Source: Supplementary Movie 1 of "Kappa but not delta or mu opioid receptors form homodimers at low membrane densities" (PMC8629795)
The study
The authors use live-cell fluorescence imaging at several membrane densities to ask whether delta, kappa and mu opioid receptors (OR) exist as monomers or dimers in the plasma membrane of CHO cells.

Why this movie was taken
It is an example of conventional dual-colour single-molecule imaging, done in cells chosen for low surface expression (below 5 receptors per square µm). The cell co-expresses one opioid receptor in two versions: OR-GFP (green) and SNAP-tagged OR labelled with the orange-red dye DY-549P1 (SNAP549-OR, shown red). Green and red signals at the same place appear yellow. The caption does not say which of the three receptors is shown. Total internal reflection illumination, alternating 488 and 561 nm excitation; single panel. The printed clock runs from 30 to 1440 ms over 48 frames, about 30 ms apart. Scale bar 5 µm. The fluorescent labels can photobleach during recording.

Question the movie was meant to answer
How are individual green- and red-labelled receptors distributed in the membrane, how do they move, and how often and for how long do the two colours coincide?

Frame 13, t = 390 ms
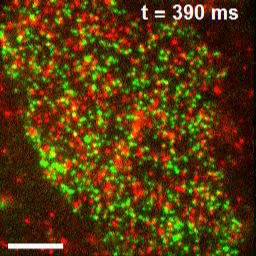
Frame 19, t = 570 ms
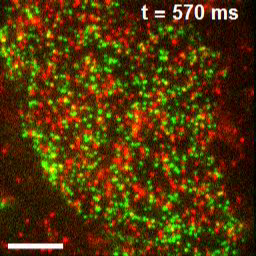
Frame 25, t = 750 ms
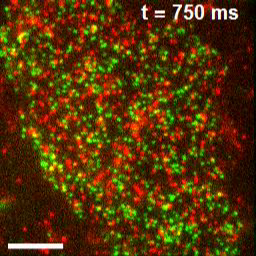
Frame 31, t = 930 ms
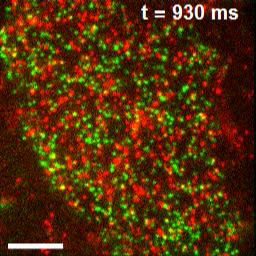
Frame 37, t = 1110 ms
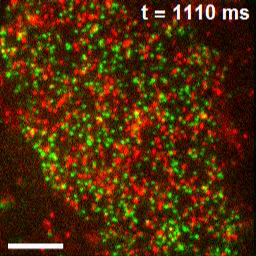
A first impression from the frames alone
A mixed-label hotspot persists for most of the movie and ends as a double-labelled core with a curved SNAP549 arm. Seen: from about 390 ms an OR-GFP/SNAP549-OR cluster recurs in nearly the same small area in most sampled frames. By about 1110 ms a hook-shaped SNAP549 segment, roughly 1 µm long, is attached to it. At 1230-1290 ms a compact, bright double-labelled core sits at the base of the arm, and by 1350-1380 ms the joint signal has broken up. The core lies slightly lower than the early cluster, so it may have drifted by a fraction of a µm or be a new arrival. Known: most coincidences in this cell last only a few frames, and OR-GFP is bleaching, so a late mixed core that stays bright is unusual. Inference: both forms may be held on a curved membrane element, such as a tubule, a vesicle with a tail or a fold. A small oligomer is also possible. The curved arm is hard to explain with a simple dimer.

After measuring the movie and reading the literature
Receptor "hotspot with arm" is passing spots
What looked like one long-lived cluster of both receptor labels with a curved tail is a crowded patch where separate spots meet for about a fifth of a second and drift apart, something unrelated spots often do in this cell.

First, what speaks against a simple account. Across this one cell, green and red coincide more than chance predicts: 34% of 745 green tracks are near red in at least 4 of 12 frames, against 19-28% in all 15 shifted or time-offset nulls, with 21 long runs against 5-9. Uneven density, colour coupling in the compressed movie and true association could each contribute, and I cannot separate them. The tests that would settle the proposed curved membrane (raw channels, a membrane marker) cannot be run.

The narrower question is whether this site holds one lasting double-labelled object with a tail. The drawing is fair: the patch has overlapping colours in 30 of 31 frames, and a red chain bends through a bright core in frames 40-42, without drift. Followed spot by spot, however, it is not one object. The core brightens because a second GFP spot arrives over frames 36-40 and merges optically with one already there, so no escape from bleaching is needed. Green and red come within 38 nm in frame 38, then separate, passing the authors' 213 nm limit after frame 42 and reaching about 500 nm by frame 46. They coincide in 6 of 12 frames by centroid and 4 of 12 by tracked peaks. The chain falls into separate puncta from frame 43, which is the reader's own condition for refutation. Whether core and arm move independently is only suggested, from 11 steps.

Such an event is not rare by chance: 19-28% of null tracks coincide with red at least as often, and mixed patches this persistent cover 2.5% of the cell against 1.4-2.5% when shifted. Elongated red segments number about 20 per frame, though this chain was the longest for two frames. In the three PhotoGate movies, including the monomeric control, coincidence lies within the null range. Movie 2 is a crop of this cell elsewhere.

A ring of red puncta about 0.9 µm wide is visible in frames 15-27. It ranks 4th of 249 sites in that window, but 24th to 71st in the others, and green shows none. Topography can mimic clustering, so a ridge is not excluded.

The source paper shows this cell in Fig. 2B and reports brief coincidences that part by diffusion; Suppl. Fig. 3A could be read only by legend. I conclude that the lasting hotspot with an arm is not supported: separate spots met and parted. The cause of their meeting, chance or brief association, is untested.

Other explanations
1. Receptors gathered on a membrane ridge, fold or tubule (about 0.08). For: red puncta outline a ring about 0.9 µm wide in frames 15-27; its ring score is 0.66, 4th of 249 red sites in that window; excess elongated red segments. Against: comparable or higher ring scores occur elsewhere (up to 0.69 then, 0.75 in other windows), the site ranks 48th, 24th and 71st in the other red windows, and green shows no ring there (56th of 263). Core steps do not follow the arm (r = -0.48/-0.42 for tip), a weak test with 11 steps.
2. Brief specific association or small oligomer (about 0.05 for a persistent complex; transient binding within the encounter is not excluded). For: cell-wide excess coincidence; two GFP spots stay merged at least 5 frames. Against: green-red overlap ends after about 6 frames; the paper finds the same mean times for ORs and monomer control.
3. Clathrin pit or vesicle with a tail (about 0.01). Against: no joint object persists; no marker.
4. Codec, colour bleed or alternating excitation as the full cause (about 0.01). Red at green peaks depends only weakly on green amplitude (r = 0.08). May raise yellow overall.

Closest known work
Nearest: PMC8629795 (source, opened): same cell; coincidences that part within frames. Nothing is left as new beyond naming this one site.
PMC5913388 (opened at passages): dopamine D2 receptor; defines incidental coincidence within 220 nm and warns that partly overlapping spots look brighter without binding. Same issue, other receptor.
PMC7125027 (opened at passages): µ-opioid receptor; 22% immobile, 34% sub-diffusive, short-lived homodimers. No core with arm.
PMC6120469 (opened at passages): kappa and mu receptor nanodomains by FCS and PALM; smaller than the roughly 1 µm arm.
PMC11217499 (opened at passages): membrane topography can mimic clustering; relevant to rival 1.
PMC6514008 (abstract only): mobile and immobile mu receptors.

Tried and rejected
Drift, repeated frames, saturation: none explains it. Small-area persistence: real at the site but matched by shift nulls. My first statement that a third of tracks coincide as often as the target used real tracks, not a null; replaced by shifted and time-offset tracks, giving 19-28%. My first claim that overlap rates match chance was too wide: cell-wide they exceed it. Random-spot simulation has a crude noise and brightness model, so it is not proof of structure. Step correlations are too short to decide. Movie 2 is not a replicate. Tests that cannot be run: raw single-channel data, bleaching steps, membrane markers.

